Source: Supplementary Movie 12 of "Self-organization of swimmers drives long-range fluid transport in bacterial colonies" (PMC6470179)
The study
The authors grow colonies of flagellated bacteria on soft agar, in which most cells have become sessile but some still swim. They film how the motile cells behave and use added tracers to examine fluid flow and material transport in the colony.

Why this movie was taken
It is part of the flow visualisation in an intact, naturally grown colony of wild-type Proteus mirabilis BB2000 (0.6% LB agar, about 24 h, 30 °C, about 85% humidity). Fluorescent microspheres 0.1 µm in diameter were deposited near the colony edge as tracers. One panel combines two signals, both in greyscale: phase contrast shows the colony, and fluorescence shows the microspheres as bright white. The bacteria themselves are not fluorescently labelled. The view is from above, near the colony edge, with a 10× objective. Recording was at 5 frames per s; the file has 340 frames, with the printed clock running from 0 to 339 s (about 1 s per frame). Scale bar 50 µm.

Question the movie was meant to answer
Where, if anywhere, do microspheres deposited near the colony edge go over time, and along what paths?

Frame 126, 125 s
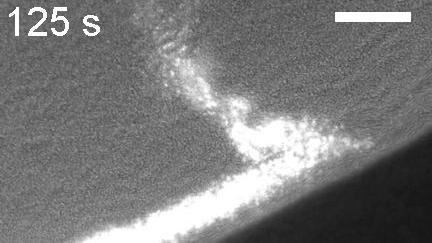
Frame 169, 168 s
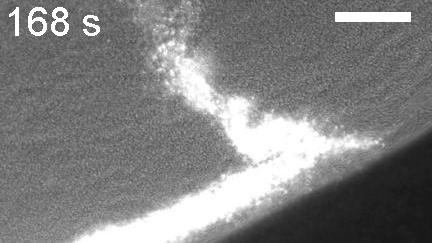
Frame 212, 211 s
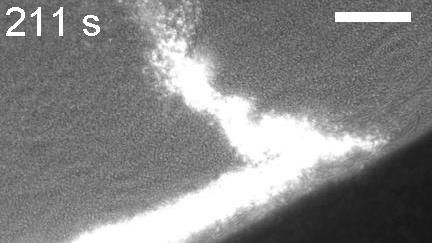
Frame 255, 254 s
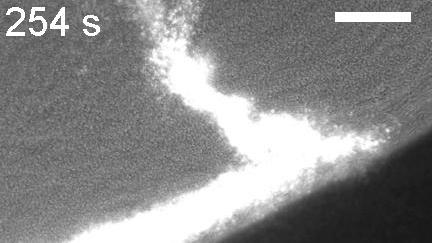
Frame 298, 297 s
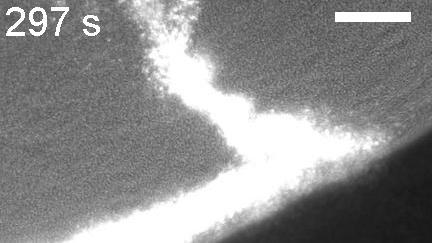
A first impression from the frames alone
Stalled tongue lines up with the inner arm, not the edge lane: possible meeting point of two edge streams. Frames: from about 104 s a tapered tongue grows past the turn, gains little after about 168 s, and thickens without forming a stream. Its axis looks nearly in line with the inner arm and oblique to the margin, so its tip converges on the edge. Inference: it may mark a stagnation zone where a bead-free stream from the other side meets the loaded one and both turn inward. Beads would then creep only slowly into the oncoming fluid. A dead end or beads sticking to packed cells fits equally well, but the collision idea also explains why the lane stops here.

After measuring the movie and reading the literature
Stalled bead wedge at a colony inlet
At the one turn filmed, where a stream of beads along a bacterial colony's edge bends into an inward channel, beads slowly fill a pointed pocket beside the turn and nearly stop about 12 µm short of the edge, but the movie cannot show what holds them there.

The colony edge carries a fluid current. In this movie the bead-laden current stops following the edge, turns sharply and runs inward along a crack. The first reader noticed a pointed tongue of beads growing on the far side of the turn, and proposed that two edge streams meet there.

The decisive test is missing. No flow could be measured beyond the tongue: at one frame per second the method failed on its own control. Everything about cause is therefore inference from one tongue at one turn.

The tongue itself is real. It emerges at about frame 100, advances 0.55 µm/s until about frame 140, then slows to 0.03 µm/s after 170. Six of six thresholds show this slowing, though the faintest signal still gains 9 µm late. Drift and repeated frames do not explain it. Its tip settles 11-12 µm from the margin, but a fainter haze later reaches the margin. It is oblique to the margin and lane (near 0° against 26-28°) and lines up with the 50 µm foot of the inner arm; the main arm lies at about 44°. Little signal passes beyond: 13 grey levels against 113 in the lane.

The simplest reading is that beads slowly fill a poorly flushed corner of the crack's mouth. The paper says beads tend to stick to cells, and stationary streaks dominate our kymographs. In one of two cracks mapped in Supplementary Fig. 6 the foot forks into two limbs with similar geometry. No fork was seen directly here.

One puzzle remains: why the lane does not continue. In Movie 11 tracer travels on around the margin, and dextran passes several inward bumps. A local weakness of the outer ring would explain it; the paper's deactivation experiment gave a tapering, stopped front. An opposing current would too. The one suggestive event is a single clump that twice moved 7-10 µm outward and returned, which a swimming cell carrying beads could also produce. Against opposing streams, tracer circulates one way around the colony, the outer ring turned the same way in more than 100 colonies, and nothing was seen arriving from the far side.

The collision idea is neither shown nor excluded. The tongue is visible in Fig. 4g,h but not discussed. Beads placed downstream, or the original 5 frames/s recording, would settle it.

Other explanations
1. Local failure of the outer motile ring, halting the edge stream (about 25%). FOR: Fig. 5f, 1 example, shows that switching off outer-ring motility gives a bright tapering front with little tracer downstream. AGAINST: nothing was switched off here. Texture 10-33 µm from the edge just downstream (s 430-475) is about as changeable as the interior (static fraction 0.14-0.28 against 0.22), but noise dominates this measure and it cannot establish motility.

2. Two edge streams meeting (first reader; about 17%). The needed test, beads placed downstream or cell flow at the original 5 frames/s, cannot be run on this file. FOR: downstream stays nearly bead-free, so the current there is stopped or directed toward the turn (inference); 1 clump was twice returned from ahead of the tip. AGAINST: tracer circulates one way around the colony and the outer ring was clockwise in more than 100 colonies. 0 objects arrived from the far side. A clump bound to a swimming cell could do the same.

3. Display or threshold effect alone (about 5%). Against: growth then near-stall at 6 of 6 thresholds.

About 8% is left for causes not listed. Rivals 1 and 2 could also create the pocket.

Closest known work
Nearest: PMC6470179 (source, opened), which shows this same colony, the edge stream, inward cracks, and stopped tracer when the outer ring is disabled. What is left as new is only the description of a slowly filling, nearly stalled tongue at one crack mouth, not a mechanism. PMC9633063 (opened at passages): Pseudomonas canals driven by surface tension that merge and split; different organism and drive, no stalled wedge in the passages read. PMC4613199 (opened at passages): beads in Bacillus subtilis swarm fluid, vortices, beads sometimes stuck together; no crack junction. PMC6299137 and PMC6881698: search listings only, not opened. No paper found on two bacterial edge streams meeting at a conduit mouth; five searches of titles and abstracts, so weak evidence of absence.

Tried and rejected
Cell flow downstream by shifted correlation at 1 s spacing: best shift 0 everywhere, also in the bead lane used as control, so it cannot see flow of about 30 µm/s. Frame-to-frame texture maps: no contrast between ring and interior. Lane kymographs: stationary streaks, no lane velocity. A possible run of beads leaving downstream in frames 227-231: near-threshold detections, not visible as a track. Drift and repeated frames rejected. Threshold dependence tested: shape of the curve holds, complete arrest does not at the lowest threshold. First ridge-angle script crashed and was replaced.

